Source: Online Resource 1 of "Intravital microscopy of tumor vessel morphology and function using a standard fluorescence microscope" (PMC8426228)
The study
The authors grow tumor xenografts in window chambers implanted in the dorsal skin of mice (a BALB/c nu/nu mouse is shown in the paper), and image blood vessels in the tumor and the surrounding normal tissue repeatedly in the living, anaesthetised animal, to measure vessel shape and function.

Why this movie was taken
It is the example of first-pass imaging used to study vascular function. The tumor is an R-18-GFP melanoma xenograft; no treatment is mentioned. A 0.2 ml bolus of TRITC-dextran (155 kDa, a red fluorescent blood tracer) was injected into the tail vein; grey-level brightness reports this tracer. Single panel, black and white camera, ×2 objective, widefield, so vessels at different depths are projected together. The plastic window is 6.0 mm across. Recorded at 44.8 ms per frame, 7.5 µm pixels; the file has been resized, and its playback may not match the recording rate. No clock or scale bar is visible in the frames supplied.

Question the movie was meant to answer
How does the tracer signal change over time in the different vessels of the tumor and the surrounding tissue?

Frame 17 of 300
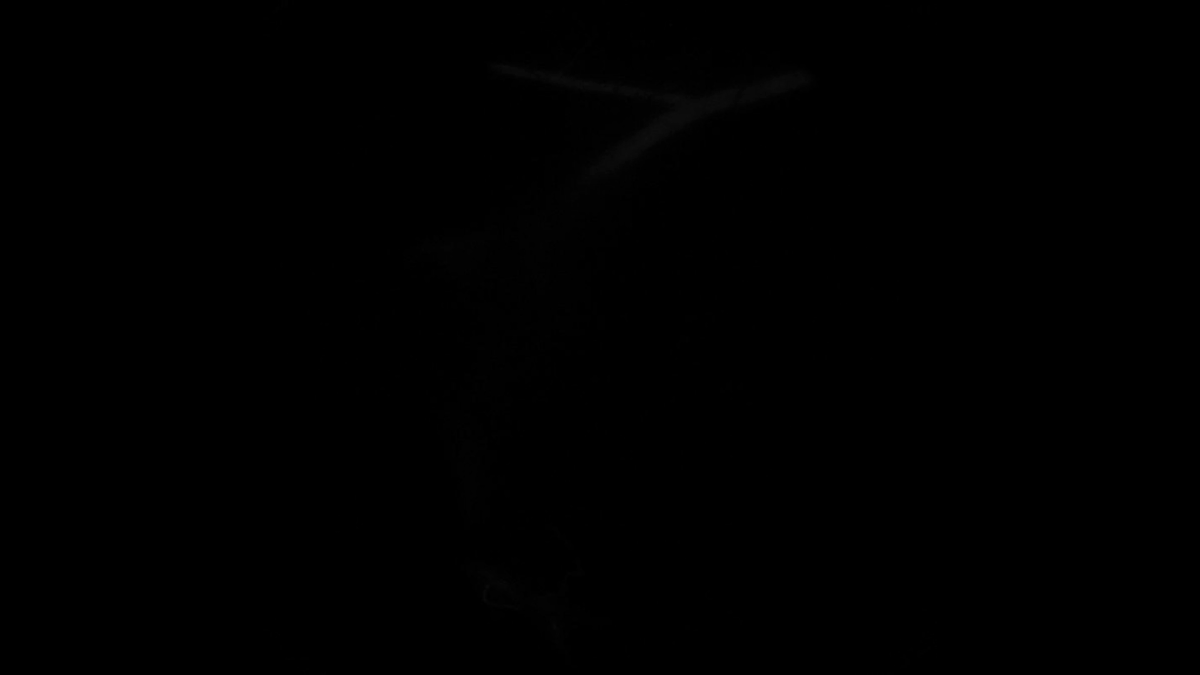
The system is a human melanoma xenograft (R-18-GFP) growing in mouse dorsal skin, fed by vessels it shares with, or has recruited from, the host. Blood normally enters skin through a few feeding arteries, spreads through arterioles into capillaries, where exchange occurs, and leaves by venules and veins. Tumor networks are often tortuous and poorly ordered, so blood can take longer or uneven routes through them. The 155 kDa TRITC-dextran is large enough to stay mostly in plasma over a first pass, so the order in which vessels brighten should report when blood reaches each one, and separate supply from drainage.

Now the leading edge of the bolus has probably just arrived. Tracer fills a forked, smooth-walled large vessel and, much more faintly, a blurred course running on from it across the window, probably the same supply route lying deeper in the tissue. A few thin, winding vessels at its far end also carry tracer. This early, selective filling suggests feeding arteries and their first branches, though one frame cannot show flow direction. The rest of the window, including the close-up area, shows no convincing vessels, so its capillaries and veins appear not yet reached. GFP is not shown, so I cannot place the tumor margin.

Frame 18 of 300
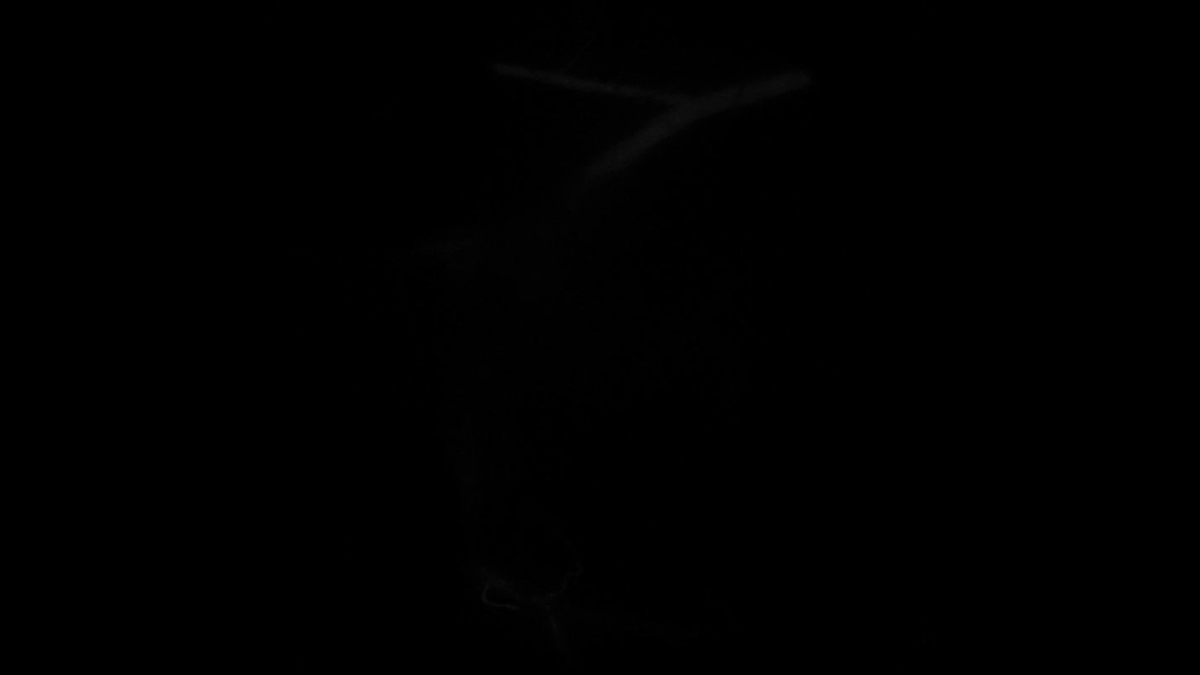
The bolus is still arriving: tracer concentration is rising in the supply route and spreading into its far branches. The forked vessel is slightly brighter along all of its arms, by a similar fraction in each, so they are filling together rather than one after another at this time resolution. At the far end of the blurred course, the winding twig now joins its parent vessel more continuously, the small looped vessel is clearer, and a faint branch has appeared running off to the side. This late extension away from the already filled trunk supports arterial inflow toward that end, though one interval cannot give a speed.

A weak haze has also widened across the tissue between the fork and these branches. It is probably tracer entering deeper, out-of-focus arterioles. Leakage is unlikely: if these are consecutive recorded frames, about 45 ms apart, a 155 kDa dextran could diffuse only micrometres, not across hundreds. No draining veins or capillary bed are resolved, so filling still looks confined to the arterial side.

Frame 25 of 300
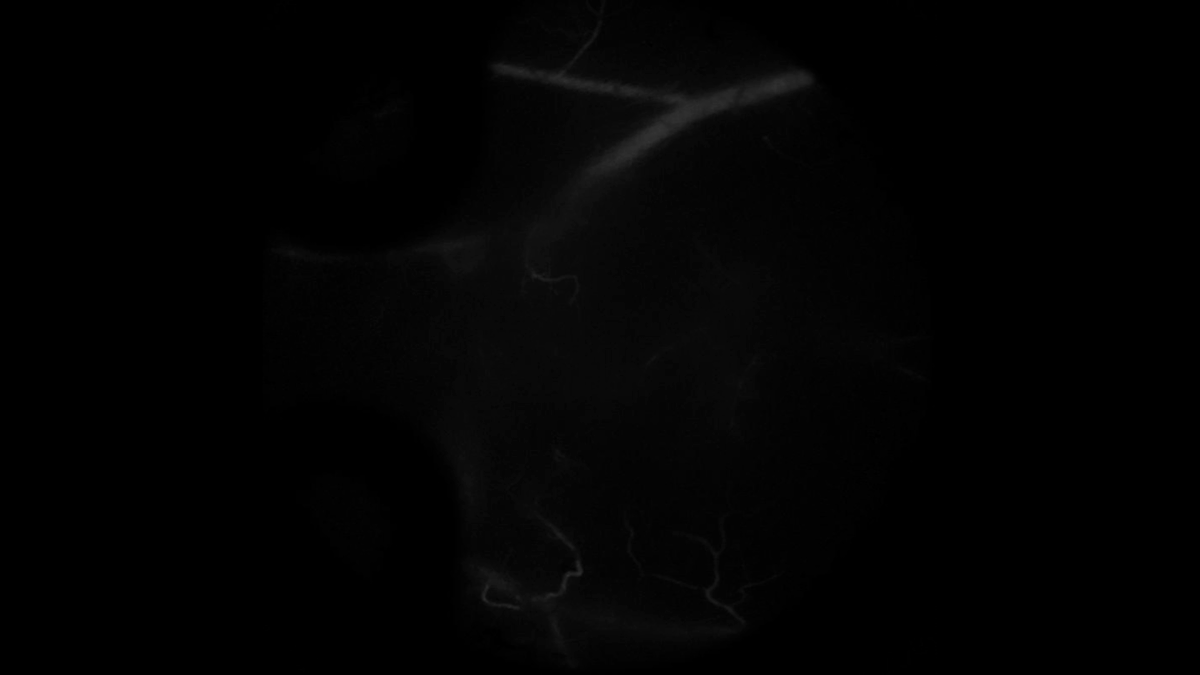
The bolus is now moving from the supply arteries into the arterioles they feed, while plasma tracer keeps rising upstream. The fork has brightened strongly, and tracer has extended up the side twig of its thinner limb. The faint side branch seen earlier now leads to a newly filled tree that is thickest at that branch and tapers into finer twigs, as expected of a dividing arteriole. Another thin, winding arteriole has appeared where the fork's blurred limb ends. Sharp twigs emerging from blurred trunks support the idea that deeper arteries send branches toward the window.

At the recorded rate this took about 0.3 s, so bulk flow, not diffusion, carried the tracer. Arterioles are filling at different times, probably reflecting different path lengths and flow speeds. Narrow dark bands crossing the fork could be overlying vessels that still carry tracer-free, light-absorbing blood. No capillary bed or draining vein is clearly filled yet.

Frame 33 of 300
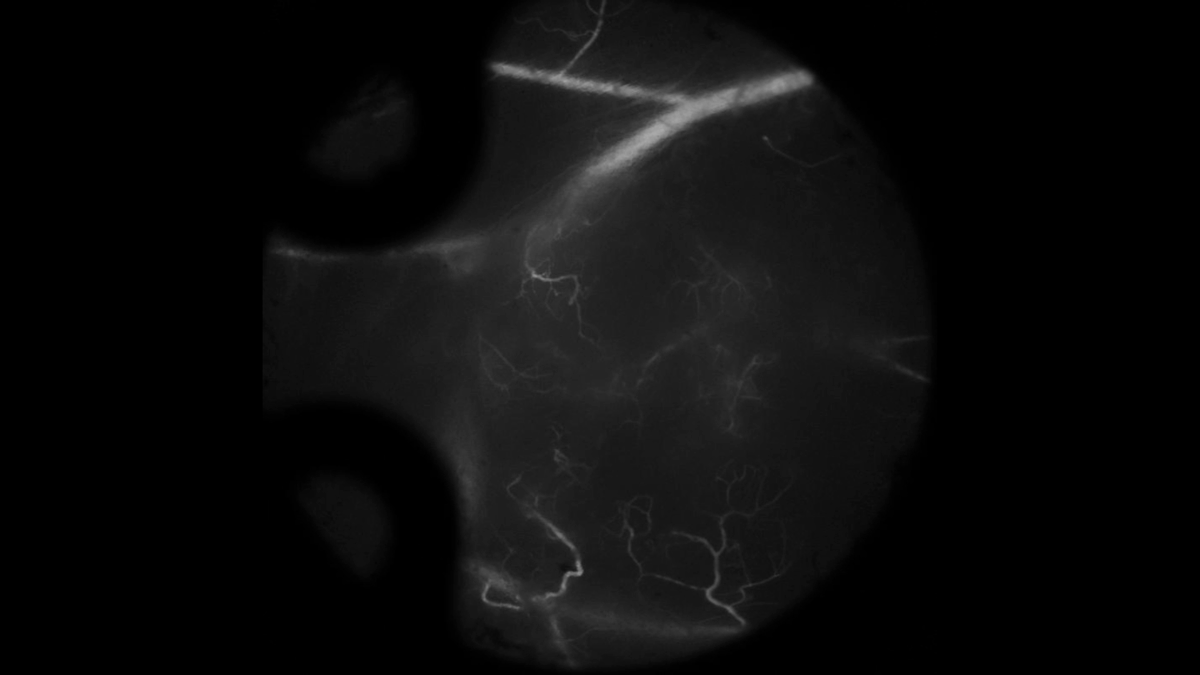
The bolus front is now passing from the arterioles into their finest branches, while tracer concentration keeps climbing in the supply artery, so the plasma peak has not yet arrived. The arteriole at the end of the fork's blurred limb filled progressively outward, first past its bend and then into a long distal twig and fine side shoots, which is direct evidence that blood flows away from the trunk. The tapering tree gained arching terminal twigs in the same way.

Separate tufts of fine vessels have also filled in the middle of the window, over blurred feeders. Deep arteries therefore probably supply several territories in parallel, their delays set by path length and flow speed. Large dark areas between them remain unfilled or unresolved.

Haze rose across the tissue within about 0.4 s, fitting out-of-focus vessels and scattered light better than leakage. The dark bands across the fork persist; they could be crossing vessels without tracer, or other light-absorbing tissue lying over the artery. No draining vein has clearly filled.

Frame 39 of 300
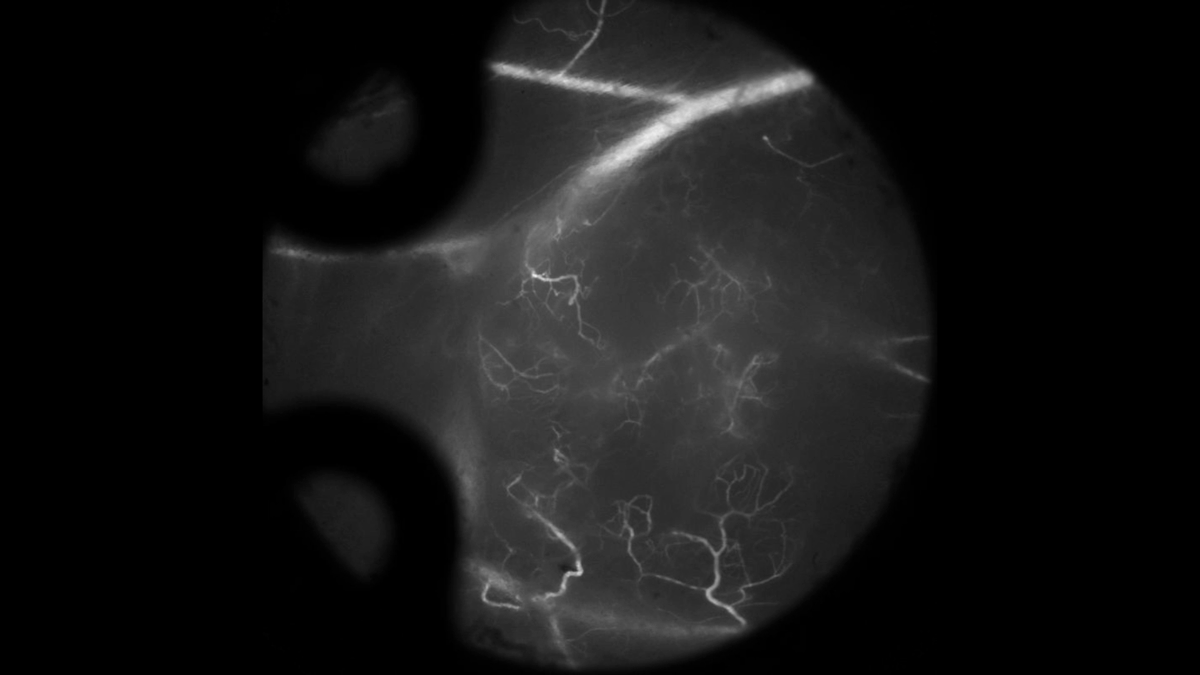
The bolus is now filling the terminal branches of several arterial territories at once, while tracer concentration is still climbing in the supply artery, so its plasma peak has not passed. Over about 0.27 s at the recorded rate, the mid-window tufts became denser and sprouted finer twigs, and the arteriole beyond the fork's blurred limb filled out to a small curled tip. The uppermost tuft now joins the blurred oblique vessel by a visible stem, which supports a deep feeder giving off branches toward the window.

Fine vessels have also appeared in tissue that looked empty, between the fork and this tuft and below the thin bent vessel near the window's edge. Part of that tissue was therefore perfused but late, probably through longer or slower routes.

Haze rose steadily with the arteries, probably from deeper small vessels and scatter. The crossing dark bands persist and no wide collecting vessel has filled, so venous return is still not evident.

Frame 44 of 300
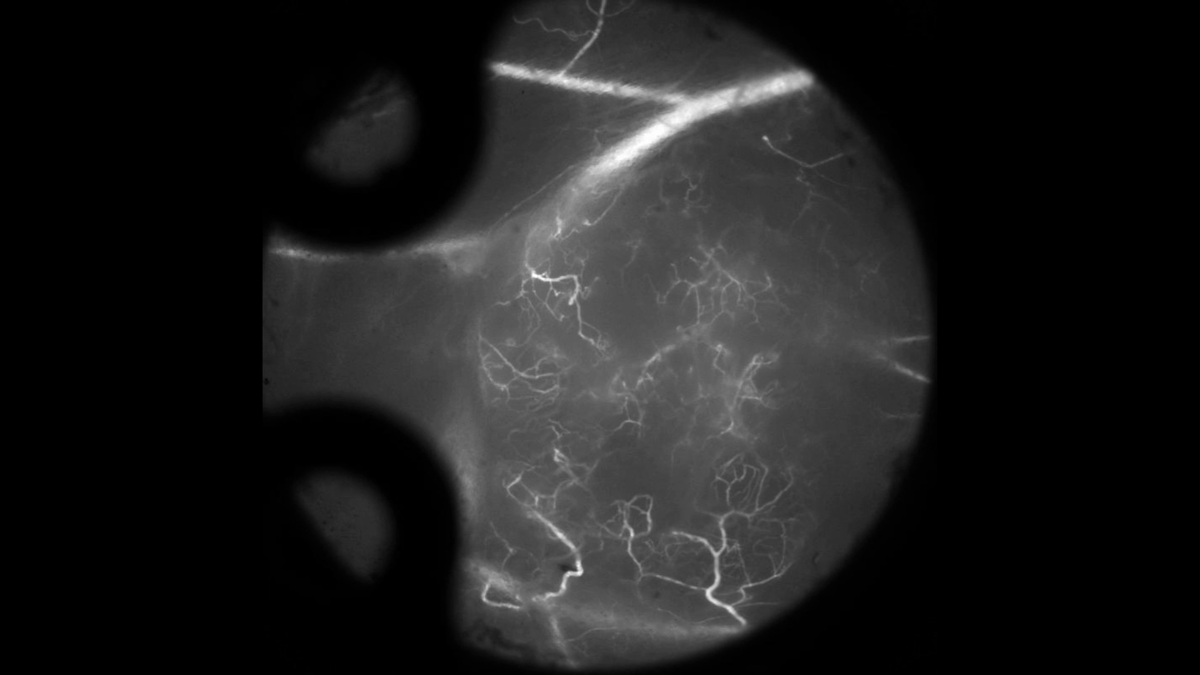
The bolus front is now moving from terminal arterioles into vessels close to capillary size, so the territories fill in more than they extend. Over about 0.22 s, the arteriole beyond the fork's blurred limb gained a small skein at its tip and coiled side shoots. The tapering tree filled fine, closely spaced twigs between its arching branches, and the tuft beside it on the window's inner side gained a fringe of thin parallel vessels. Blood probably slows here as it divides among many narrow paths.

The faint tuft below the fork is now distinct, and new twigs have appeared near the far window edge, so arrival remains staggered. The mid-window tufts are beginning to merge through fine vessels and haze, yet patches between territories stay dark; these may be fed late, poorly perfused, or hold capillaries too fine to resolve.

The supply artery shows no sign of washout. The crossing dark bands persist, and no collecting vein has clearly filled.

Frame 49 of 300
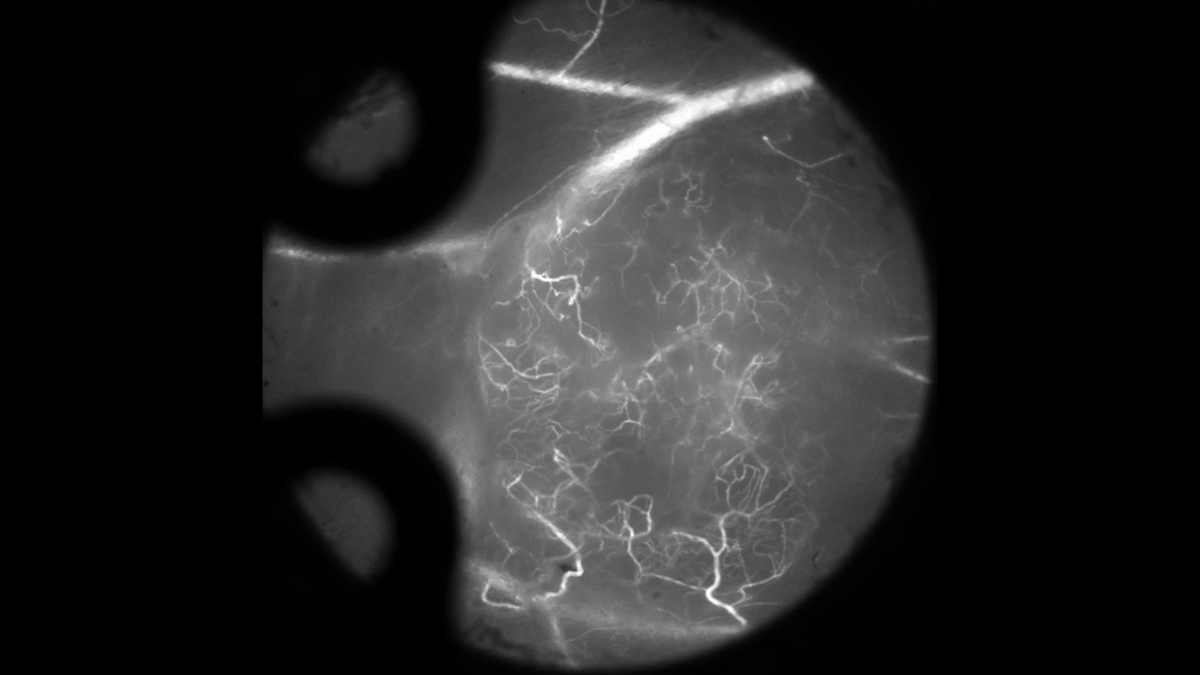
The bolus is now spreading through the finest vessels between the arterial territories, so the microvascular bed is filling in while the arteriolar trees hardly extend. Over about 0.22 s, tracer rose gradually in wavy, near-capillary vessels along the window's inner side, in the tuft below the fork, and in short segments between the mid-window tufts. Fine twigs now also span the gap between the thick bent arteriole and its looped neighbour, suggesting the territories meet through small vessels, although overlap in depth could mimic a connection.

Filling remains uneven. A patch in the lower middle, and a smaller one beyond the curled arteriole tip, stay darker as haze rises around them. Because their surroundings have filled, late or sparse perfusion there is more likely, but unresolved capillaries remain possible.

The supply artery has stopped its steep climb: its trunk and thinner limb, which stay below the display's maximum, gain almost nothing over the surrounding haze, so the arterial plasma concentration is at or near its peak. Only the thick limb is too bright to judge. The fork's dark bands persist, and no draining vein has clearly filled.

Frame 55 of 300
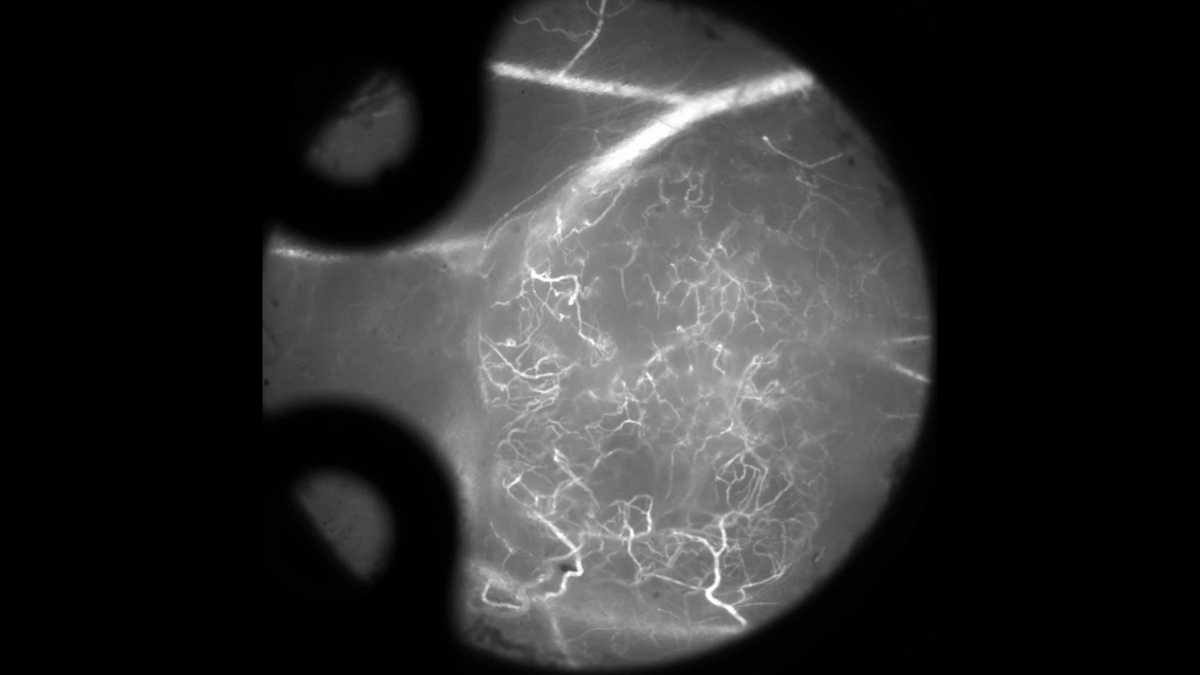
Tracer-carrying plasma is now advancing through the smallest vessels just as its concentration in the supply artery turns over. Over about 0.27 s, the fork's unsaturated trunk and thinner limb reached their highest brightness and began to lose contrast against the still-rising haze, by several per cent, so the arterial peak is passing here while the microvessels are still filling. The arteriolar trunks barely extended, the skein at the curled arteriole tip became denser, wavy vessels along the window's inner side sharpened, and the mid-window tufts filled into a nearly continuous mesh. The haze rose with them, as expected if many unresolved capillaries are filling.

The dark patch in the lower middle is now better outlined: a thin vessel arches over its edge and long, fine vessels run down beside it, but almost none appear inside. Sparse or delayed perfusion there remains likely.

A softer, wider segment beside the bent arteriole, running toward its looped neighbour, brightened late. It could be an early venule or a deeper arteriole; its flow direction is unresolved. Tracer has probably entered the first post-capillary segments, but no large collecting vein has clearly filled.

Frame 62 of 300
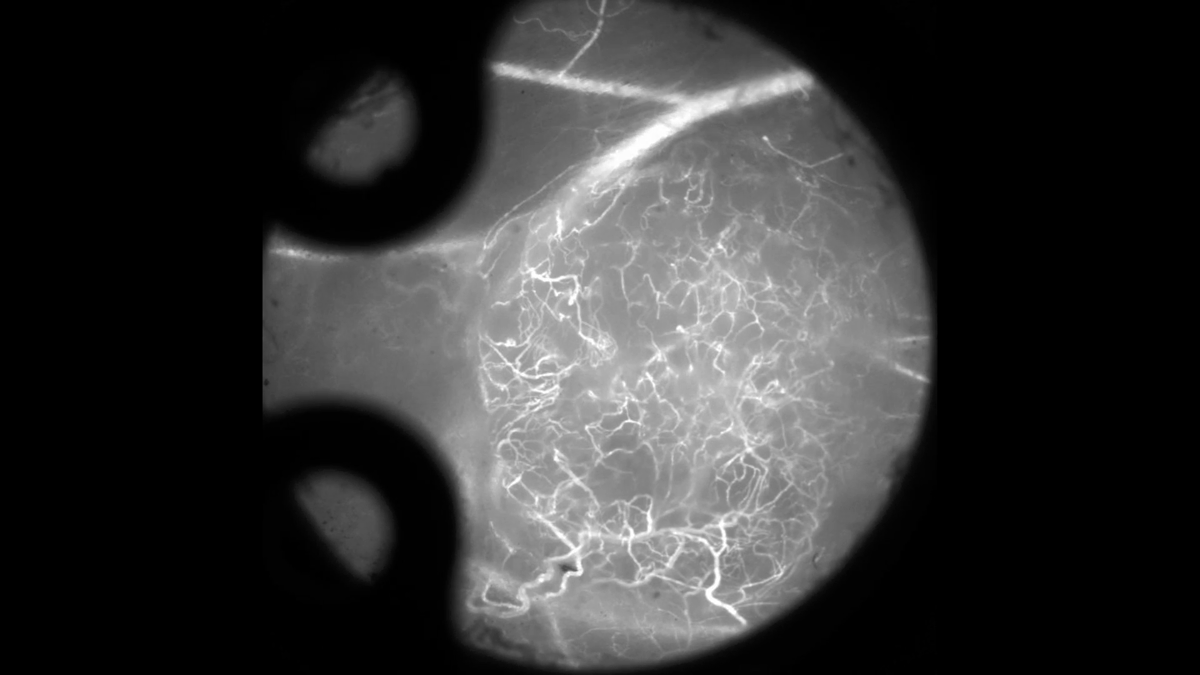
Tracer has begun to leave the microvessels into venules, while the supply artery is already washing out and the smallest vessels keep filling. Over about 0.3 s, the late, soft segment beside the bent arteriole grew into a continuous, wider channel. It now joins vessels from the looped neighbour and the tapering tree's side, and continues as a winding second course beside the bent arteriole, reaching around the loop near the window's edge. Late filling, convergence and pairing with an artery favour the early-venule reading over a deeper arteriole, and this is the first good evidence of venous return. A rapid local route or shunt may explain why this venule fills before others.

The fork's trunk dimmed by about 7% even as the haze around it rose, and the fork's thinner limb and the bent arteriole lost contrast too, so plasma entering the tissue now carries less tracer than plasma ahead of it.

Elsewhere, the mid-window mesh thickened and fine vessels along its far margin sharpened, giving the network a rounder outline, perhaps the tumor's, though GFP is needed to say. A faint, wavy vessel appeared in the tissue between the window's posts, its type unclear. The first thin vessels have entered the lower-middle patch, so it is at least partly perfused, but late.

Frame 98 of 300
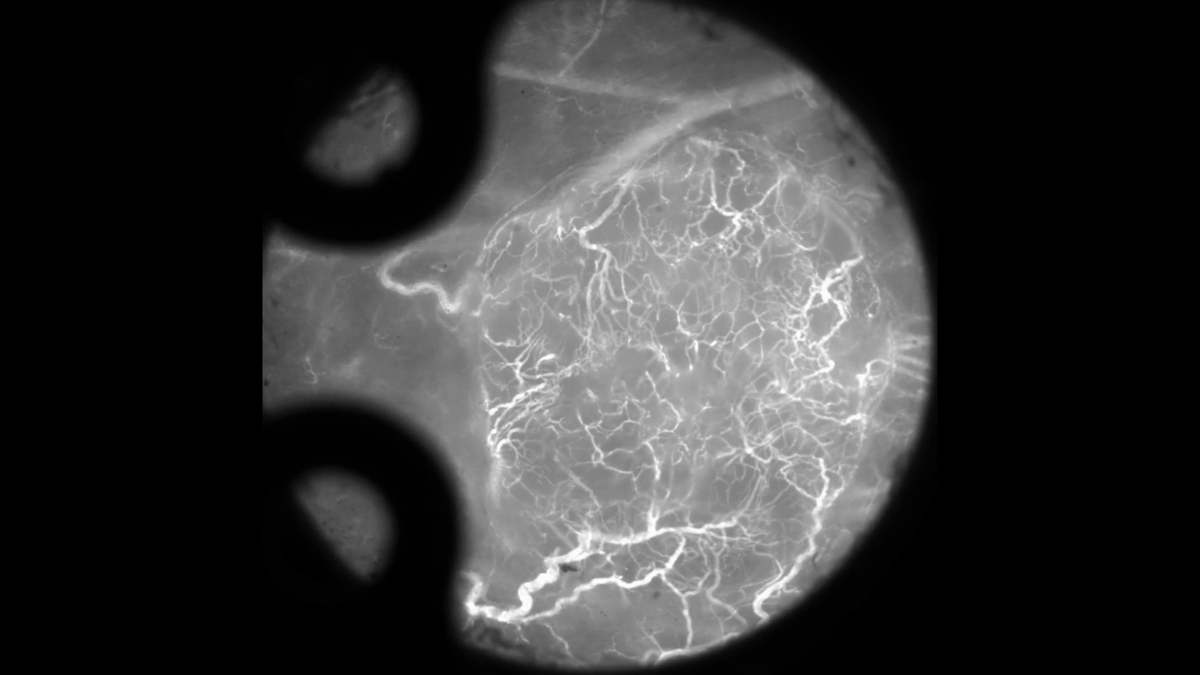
The first pass has turned from supply to drainage: the bolus peak has left the feeding arteries and its blood is collecting in veins. Over about 1.6 s at the recorded rate, the fork faded throughout, followed by its side twig, the arteriole beyond its blurred limb and the thick bent arteriole, so tracer-poorer plasma is following the bolus through them. The central mesh and haze kept rising at first, peaked about 1.1 s after the fork, and are now dimming, more consistent with clearance than with accumulating leakage.

Meanwhile fine vessels converged into wider channels that brightened as the arteries fell, which is strong evidence that they are veins. The early venule beside the bent arteriole filled first, confirming that reading. The wavy vessel between the posts and several vessels at the far margin came next, overlapping in time, and a trunk gathering parallel branches near the fork's blurred limb rose later.

These outlets lie mostly around the network's rim. Other R-18-GFP tumors likewise have supplying arterioles in the centre and draining venules at the periphery (PMC3386940). Their staggered filling probably reflects unequal path lengths and flow speeds. A few thin vessels have also filled across the lower-middle patch, so part of its emptiness was delay.

